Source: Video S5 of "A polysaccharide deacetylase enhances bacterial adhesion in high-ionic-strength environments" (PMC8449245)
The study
The authors work on the holdfast, a polar polysaccharide-containing adhesin, in the marine bacterium Hirschia baltica and the freshwater Caulobacter crescentus. They ask what the polysaccharide deacetylase HfsH does for holdfast properties. H. baltica makes its holdfast at one cell pole and a budding stalk at the other.

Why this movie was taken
It is one of a set varying HfsH level. The cells are H. baltica lacking hfsH and carrying a plasmid with hfsH under a copper-inducible promoter. This file is probably the 0 µM CuSO4 (uninduced) condition; the file order suggests this but no label confirms it, and the set also includes 50 and 250 µM. Cells were mixed with AF488-WGA, injected into a microfluidic chamber, left 30 min without flow, then imaged at 1.4 µl/min. Single panel: phase contrast (grey) merged with AF488-WGA (green), a lectin that binds N-acetylglucosamine in holdfast. Images every 20 s; no clock or scale bar is visible in the frames supplied.

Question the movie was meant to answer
At this HfsH level, how do cells and holdfast material on the chamber surface behave under flow?

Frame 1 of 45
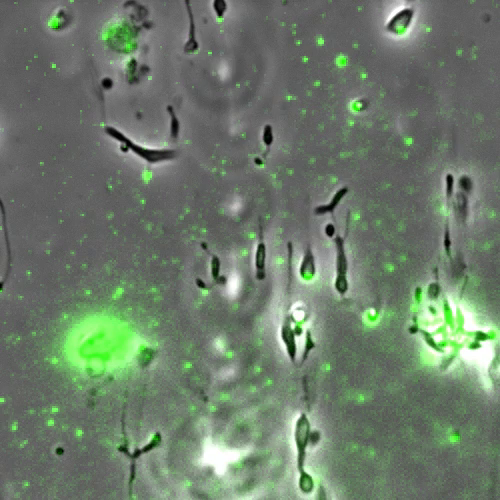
*Hirschia baltica* attaches by a holdfast at one pole and reproduces from the other, where a thin stalk extends and a daughter buds from its tip. Several cells here show that plan: narrow stalks, some ending in a swelling that is probably a bud, and a few cells with WGA concentrated at the blunt pole opposite the tapered end.

The holdfast is a polysaccharide-containing adhesin, and WGA reports its N-acetylglucosamine. HfsH is thought to remove acetyl groups from some holdfast sugars; in *Caulobacter* this was proposed to unmask amines that help anchor the holdfast, and cells lacking HfsH shed faint holdfast fibres under flow (PMC5362036). With hfsH deleted and the plasmid copy probably uninduced, deacetylation should be low, apart from any promoter leak. Flow then tests two links: holdfast to surface and holdfast to cell.

After the static incubation, much of the holdfast material is already separate from cells. WGA-positive spots are scattered where no cell body is visible, and a diffuse halo surrounds one cluster, as if its adhesin were spreading. Another cluster resembles a rosette, with cells radiating from a WGA-rich core, so some material still holds cells together. Many cells lack a detectable polar signal. Shedding is the likely explanation, though one frame cannot show it, nor which spots are surface-bound. Many cells share an orientation, probably aligned by flow.

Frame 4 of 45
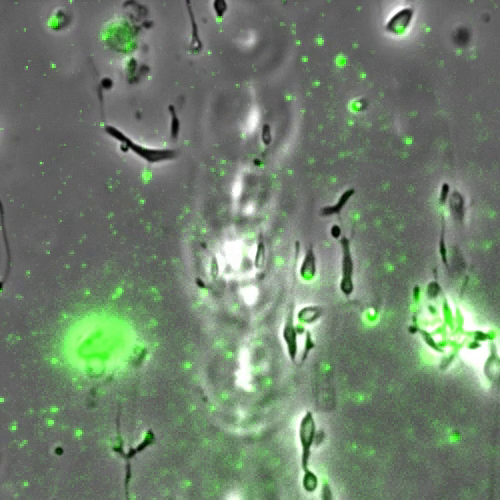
Over this first minute, flow pulls on the cells but clears few of them, and the free holdfast material stays on the surface. Most isolated WGA-positive spots keep their places relative to one another, so this holdfast is anchored to the surface even with no visible cell attached, which answers the question left open earlier. With low deacetylation, the holdfast-to-cell link may be the weaker one, but no labelled cell is seen leaving its holdfast here.

The remaining cells differ in their freedom. A teardrop-shaped cell with WGA at its blunt pole stays put, while the neighbouring chain with no clear WGA sways sideways together, as do the branched group and the cells beside the rosette, probably on flexible tethers. Above the central trio, a cell first seen nearly end-on tilts into view, apparently pivoting on a WGA-positive contact that holds. The diffuse halo has not clearly spread. The out-of-focus material drifting past is probably a clump in another plane.

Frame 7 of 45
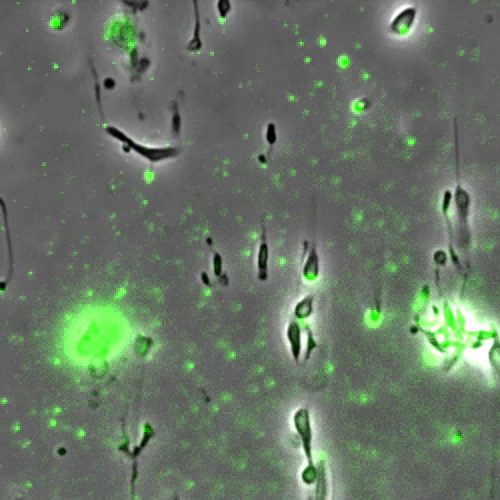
Flow now breaks the weakest attachments. The chain beside the teardrop cell, together with its branched neighbour and the small round cell between them, holds through most of the interval, then is gone within a single 20 s step. The nearby WGA-positive spots stay. So does the small WGA-capped cell that a faint strand from the chain seemed to reach; it had stood nearly end-on. The chain may have torn away from that cell's holdfast, or it may have been held by entanglement; having no clear WGA of its own, it does not settle which link failed.

In the same step, the anchored cells swing into line. The teardrop cell keeps its WGA-rich pole fixed while its stalk trails away, the WGA-capped cell and the pivoting cell above the trio tip the same way, and a cell by the rosette trails a long thread. The diffuse halo yields too, shifting downstream by about an eighth of its own diameter, as a soft, poorly cohering adhesin might, while the rosette and compact spots do not. Such synchrony suggests that drag rose abruptly, so the earlier swaying probably reflected weaker flow. Holdfast under these cells still bears the load.

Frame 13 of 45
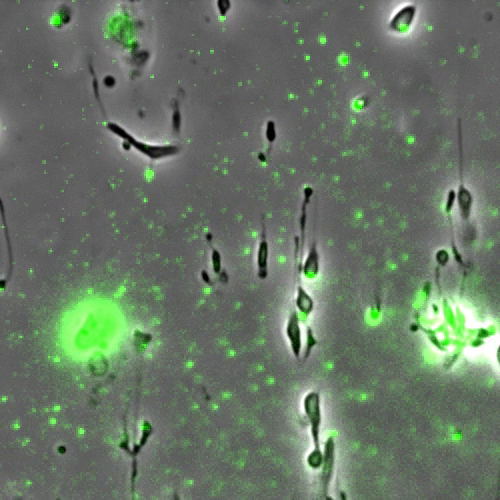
Attachment here now looks more like creep and exchange than a steady clearing. In the first 20 s a chain of cells comes to lie beside the teardrop cell, then stays there. It was probably snagged from the flow, although it could have swung into focus from another plane. Its upstream end seems to meet the tip of the cell pivoting above the trio through a fine thread, and that cell now tilts toward it; the chain is probably hooked there and pulling, yet the cell's WGA-positive contact holds the extra load.

The stalk-and-bud pair upstream and its elongated neighbour slip downstream together, mostly early on, and then stop. The neighbour's WGA-positive tip travels with them, so their anchor, probably out of view, stretched or slid without breaking. The diffuse halo keeps creeping downstream relative to fixed spots, by about a twentieth of its diameter over two minutes, which fits a weakly cohesive adhesin.

One long-stalked cell with no clear polar WGA is lost late, within a single step, leaving no obvious large deposit. The teardrop cell and most isolated spots stay anchored, so surface-bound holdfast still resists this flow.

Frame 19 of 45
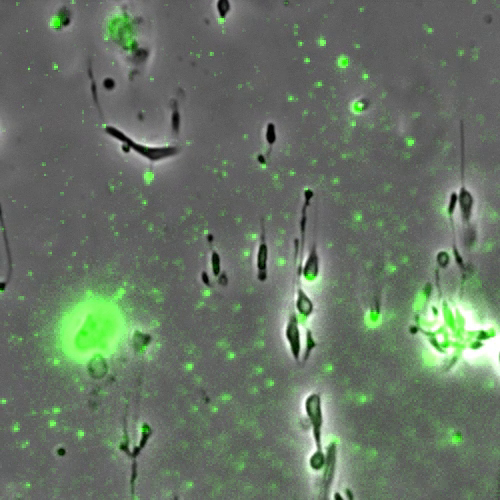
A holdfast-bearing cell now loses its grip. The large teardrop cell near the downstream edge, with WGA concentrated at its upstream-facing pole, stays put for the first 20 s and then vanishes within one step. It leaves no WGA-positive patch where that pole had been, although nearby spots remain. Its holdfast probably left with it, so here the holdfast-surface bond may have been the weaker link. Residue too thin to see, or an anchor in another plane, remains possible. This qualifies the earlier suspicion that the holdfast-cell link is the weak one: poorly deacetylated adhesin may fail at either interface.

Elsewhere the system has nearly settled. The teardrop cell beside the snagged chain, the rosette and most isolated WGA-positive spots hold, and the diffuse halo's downstream creep has slowed to less than half its earlier rate. The slowing fits a soft adhesin that is approaching a new balance with the drag. The cells remaining are probably those whose anchors tolerate this drag, leaving rare, abrupt failures rather than steady clearing.

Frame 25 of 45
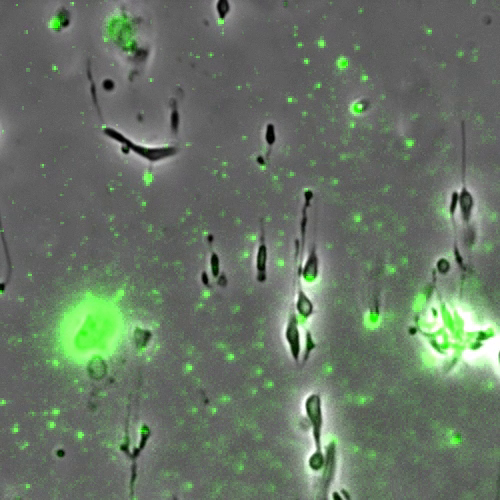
The attached population is now mechanically stable: over these two minutes, none of the clearly visible cells or larger holdfast deposits is lost. The teardrop cell beside the snagged chain keeps its WGA-rich pole fixed, the small WGA-capped cell between it and the rosette holds, and the isolated WGA-positive spots keep their arrangement. The diffuse halo neither spreads nor thins visibly, so any earlier yielding of its adhesin has stopped or become too slow to detect here.

The main exception is the round cell downstream of the rosette. Late in the interval it shifts slightly upstream while its thread and neighbour shift a little sideways, then it stays tethered. A small change in drag on a flexible link probably explains this better than detachment.

Flow has probably already removed the weakest attachments. Even with presumably low deacetylation, some holdfast therefore supports lasting attachment, though this interval cannot show whether its interface with the cell or the surface is weaker.

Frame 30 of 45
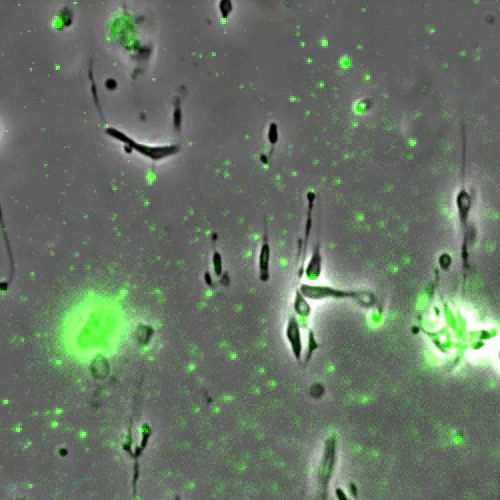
One cell now breaks free and is caught again within a few body lengths, with no net loss from the view. The stalk-and-bud pair upstream first slips downstream until its bud lies beside the neighbour's WGA-positive tip. One step later it lies across the flow, its body against the downstream end of the trio and its bud at the small WGA-capped cell, where it stays. The neighbour and its WGA tip hold, so the link the two seemed to share has parted or released the pair. The pair has no clear WGA of its own, so entanglement with stalks and threads, or sticking to the other cells' holdfast, probably caught it.

The WGA-capped cell and trio keep their anchors despite what is probably extra drag, so their holdfast has strength to spare. By the rosette, the small cell beside the threaded one disappears from that position late on, lost or swung into line. Most isolated WGA spots and the halo are unchanged.

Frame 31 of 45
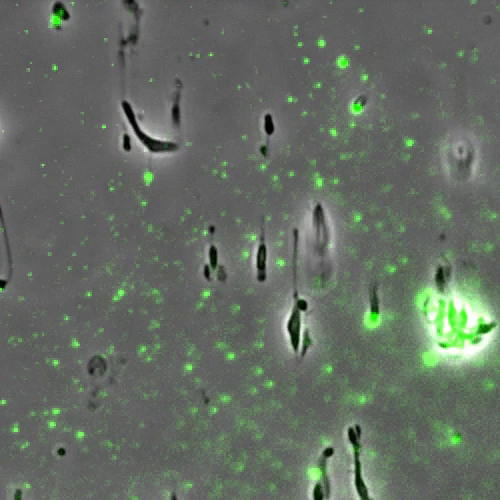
The surface now loses many cells and its largest soft deposit within a single 20 s step, so the earlier stability held only for the drag at that time. The diffuse halo goes essentially whole, leaving scattered WGA-positive spots and a short streak in its former area. Its connection to the surface therefore gave way; the small deposits could be torn residue or holdfast it had hidden.

Cells visibly held by holdfast fail too. The long-anchored teardrop cell, the cell pivoting above the trio, and a cell at the downstream edge all vanish from their places, and little or no WGA remains at any of the three former contacts, which fits failure between holdfast and surface. A blurred cell nearby could be the teardrop lifted out of focus. The snagged chain, caught pair, upstream neighbour and a WGA-rich cluster near the downstream edge also go.

The small WGA-capped cell holds and swings into line, while the bent cell's free arm sweeps downstream, pulling against the WGA-positive deposit it is tethered to. A surge in flow is the likely cause, because a companion movie at another HfsH setting also begins to clear at this frame. The rosette core and most isolated WGA spots survive, so compact, surface-bound holdfast resists a load that removes many cells and the bulky deposit.

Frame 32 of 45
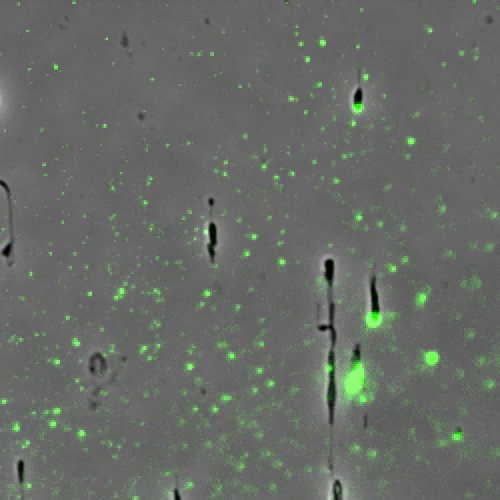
The higher load now defeats even the rosette, so last interval's view that its WGA-rich core could resist this drag held for only one more step. Its cells and most of the core leave together, which suggests that cell-to-cell binding through holdfast outlasted the core's grip on the surface. A bright round deposit at its upstream edge and a smaller patch at its side stay behind, so the adhesin probably also parted from itself or had several separate anchors.

Compact holdfast fails as well. The bent cell goes together with the WGA-positive deposit it hung from, so that anchor pulled off the surface and was not left behind. The brightest isolated deposit, which had no visible cell, is lost too, as are the trio's remaining cells and a WGA-bearing cell near the downstream edge. Failure is not universal: the small WGA-capped cell holds, and the cell far downstream of it keeps its WGA-positive pole while its stalk trails with the flow.

The bud-bearing group in mid-field slips downstream and straightens. A long chain and a WGA-heavy cell now lie upstream of the capped cell, probably carried in from the displaced upstream group and snagged. Most small isolated WGA spots remain.

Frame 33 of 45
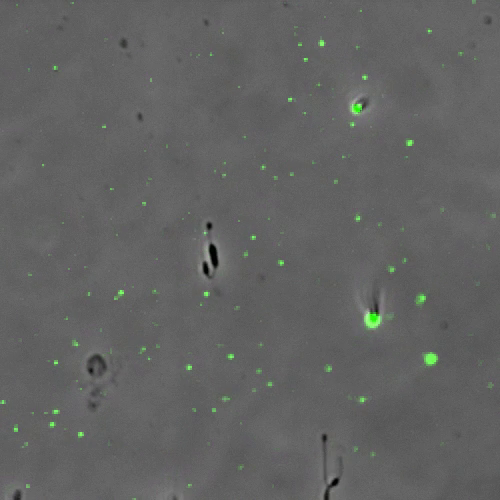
Drag on the attached cells probably drops here. The bud-bearing group in mid-field springs back upstream and folds, and a cell near the upstream edge retreats similarly, while the fixed WGA-positive spots between them stay put. Last interval's "slip" by the bud-bearing group was therefore probably at least partly elastic stretching of a tether. The small WGA-capped cell still points downstream but blurs and foreshortens, as if its body were lifting off the surface, and the one far downstream tips toward end-on, the pose it held before the surge. Both keep their labelled poles anchored, so holdfast here acts as a pivot.

The snagged WGA-heavy cell is gone with its bulky deposit; the small spot beside its former place was there beforehand and is not residue. The long chain has also left; a branched chain at the upstream edge may be part of it, recoiled. Their brief stay fits weak entanglement better than firm adhesion.

The brighter compact spots mostly persist, but a bright one near the upstream edge is lost, so a cell-free deposit can also come off the surface. Faint ones fade field-wide, possibly from focus or exposure, so their loss cannot be read as detachment.

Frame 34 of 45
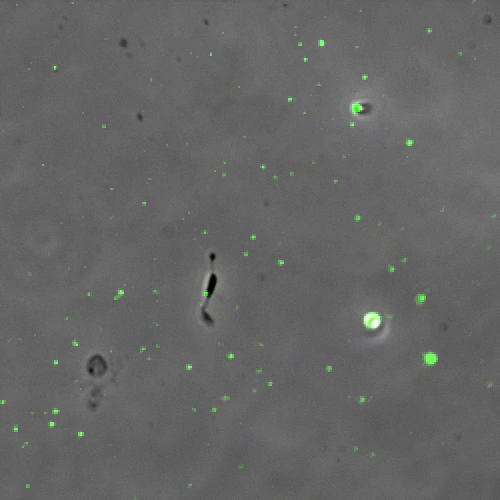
The flow on these cells has probably slackened further and may even be creeping backward. The bud-bearing group in mid-field moves upstream again by roughly a body length or more while the fixed WGA-positive spots around it hold. Its folded stalk opens, leaving one cell trailing on the upstream side. The earlier reading of elastic recoil is therefore incomplete: weak backflow could carry a loosely tethered, or even free, group the same way.

Both cells with WGA-rich poles tell the same story. The small WGA-capped cell, whose body had still pointed downstream, now stands nearly end-on with a faint stalk curving the other way, and the one far downstream turns to lie across the flow. Their holdfast keeps each pole in place as the body pivots.

The branched chain and another cell at the upstream edge are gone, perhaps drawn out of view and not necessarily detached. The WGA spot now on the mid-field group is a surface deposit it has moved over, not new holdfast.

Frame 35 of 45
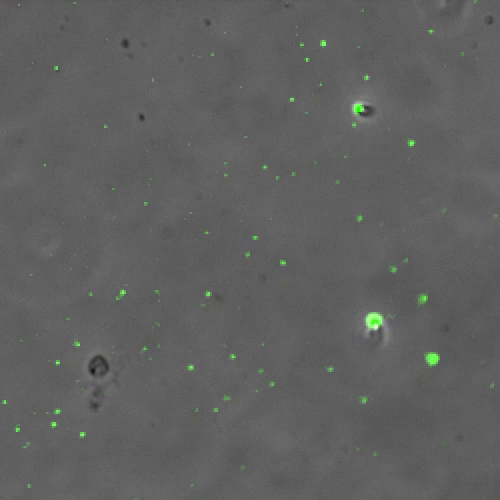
The mid-field bud-bearing group is gone within this 20 s step, after two steps of moving upstream. The WGA-positive spot it lay over stays in place among its neighbours, supporting the view that the spot is a surface deposit. No new bright deposit marks the group's former place, so it was probably held weakly, by a stretched or entangled tether, or was already free. Whether it drifted upstream or lifted out of focus is not visible.

The two cells with WGA-rich poles show what holdfast anchorage adds. The small WGA-capped cell, nearly end-on before, now leans its body upstream while its pole holds, and the far downstream cell tips slightly the same way. This favours weak backflow over simple slackening, since an elastic tether is not needed to explain it. These poles therefore act as pivots that tolerate reversed drag, and the larger surface-bound deposits also hold. Even with presumably low deacetylation, some holdfast stays firmly attached at both interfaces.

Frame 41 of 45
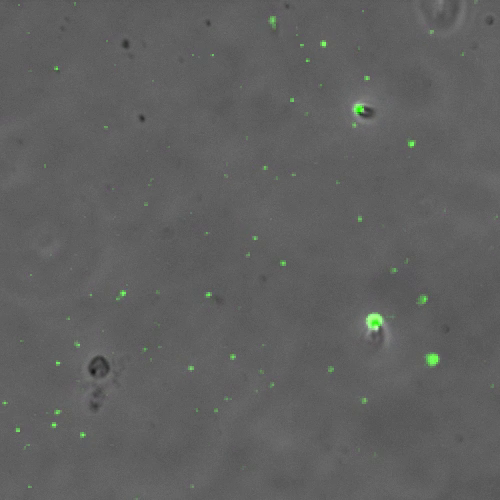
The surviving attachments sit under a nearly constant load for these two minutes: no clearly visible cell or larger WGA-positive deposit is lost. The small WGA-capped cell still leans upstream and the far downstream cell still lies across the flow, each held at its labelled pole. With neither body pivoting further, the drag is probably weak and steady, so this calm is a mild test and says little about how much stronger these anchors are than those that failed.

The one clear change is an arrival. A faint, blurred body, probably a cell slightly out of focus, enters at the downstream edge about 20 s into the interval, moves upstream for roughly 40 s and then stops, which fits continuing weak backflow. A WGA-positive patch sits at its downstream end, dim at first, and nearly doubles in peak brightness in the last step. The patch has probably settled toward the focal plane, or the cell has been caught with its holdfast turning into view. Newly secreted holdfast is possible but cannot be told apart from a change of focus here. The flickering of the faintest spots is not evidence of detachment.

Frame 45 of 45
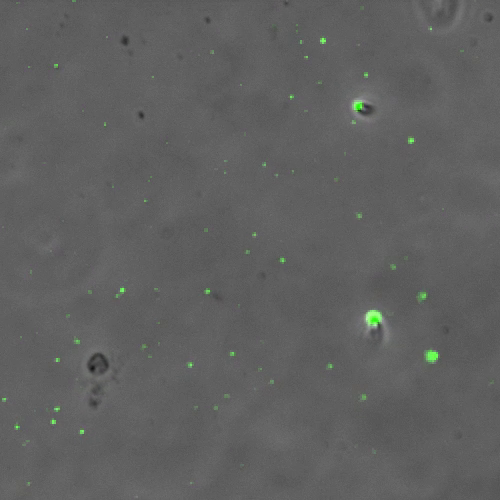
The WGA signal reported in the last note does not last. The patch near the downstream edge dims within 20 s and is gone from view 20 s later, while fixed spots around it keep their brightness, so bleaching is unlikely. The blurred body it sat on stays behind, slightly farther upstream, to the end. The adhesin may therefore have come away from that cell, or its labelled end may have tipped out of focus as the body moved; the frames cannot separate these.

The rest of the system does not visibly change. The small WGA-capped cell still leans upstream and the far downstream cell still lies across the flow, each anchored by its labelled pole, and the larger deposits stay put. Drag is probably still weak and steady.

The movie ends with two clearly holdfast-anchored cells among many deposits with no visible cell. With HfsH presumably low, most cells were lost, yet some surface-bound holdfast persisted. Those deposits fit failure at the cell side before imaging, but the labelled cells seen to leave during the flow mostly left no holdfast at their former contacts, so the surface bond fails too. Without the induced conditions, this movie cannot assign either failure to low deacetylation.

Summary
*Hirschia baltica* anchors by a polar holdfast and buds from a stalk at the other pole, so resisting flow requires bonds from holdfast to cell and to surface. WGA reports holdfast N-acetylglucosamine. From 0 min, many WGA-positive spots had no visible cell, beside a diffuse halo and a holdfast-rich rosette. At 2:00 a chain and its neighbours left and the halo shifted downstream in one step, then crept ever more slowly until 9:40, as a soft adhesin under steady drag might. A WGA-capped teardrop cell left at 4:40 with no visible residue. A few unlabelled cells slipped or were snagged; from 5:00 to 9:40 losses were few. At 10:00 several cells and the halo left within one 20 s step, and at 10:20 the rosette followed, leaving a bright deposit. A companion movie at another HfsH setting cleared in the same frames, so a surge in flow is the likely cause. From 10:40 to 11:20 mid-field cells moved upstream and anchored bodies pivoted, probably during weak backflow; anchored cells in the companion movie turned at 11:00 to 11:20. By 14:40 two clearly holdfast-anchored cells and many compact, fixed deposits remained.

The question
Partly answered. At this HfsH level, probably uninduced, most cells were eventually lost (frames 7, 15, 31–35), mostly in abrupt steps. Many compact WGA deposits without visible cells stayed fixed from frame 1 to 45, so holdfast can hold the surface without a cell. That fits shedding before imaging. The failures seen during flow point mainly to the surface side: two teardrop cells, the pivoting cell, a downstream-edge cell and the bent cell left little or no WGA at their contacts (frames 15, 31, 32), the halo went almost whole, and two bright cell-free deposits were lost (frames 32, 33). One late arrival lost its WGA signal while its body stayed (frame 43), a possible but unproven cell-side loss. Two capped cells withstood the flow throughout. Faint spots dimmed across the field at frame 33, so their loss cannot be counted. The companion field also lost most of its cells, so the clearing itself cannot be credited to low HfsH. Its exact induction level is unlabelled, and without matched fields, wild type or measured flow, HfsH's role cannot be assigned.

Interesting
1. The rosette left mostly as a unit at 10:20, yet a bright deposit that had been at its edge from the start stayed. Cell-to-cell cohesion may exceed surface adhesion where many holdfasts merge, with some tearing within the adhesin or several separate anchors. Moderately sure of the loss, unsure of the mechanism. Test: stepped, measured shear with fast imaging of rosettes across CuSO4 levels.

2. Two cells kept their WGA-rich poles fixed while their bodies turned, and the small capped cell reversed to lean upstream. Holdfast may act as a flexible pivot that lets a body realign and lowers load on the bond. The pivoting is clear; the benefit is a guess. Test: controlled flow reversals, measuring angle and detachment in cells with different holdfast sizes.

3. A chain and a stalk-and-bud pair without clear WGA snagged on anchored neighbours (2:20, 9:00). Stalks may help retain cells lacking strong holdfast by entanglement, though undetected holdfast could do the same. Low confidence. Test: mix differently labelled holdfast-null cells with anchored cells and count captures.

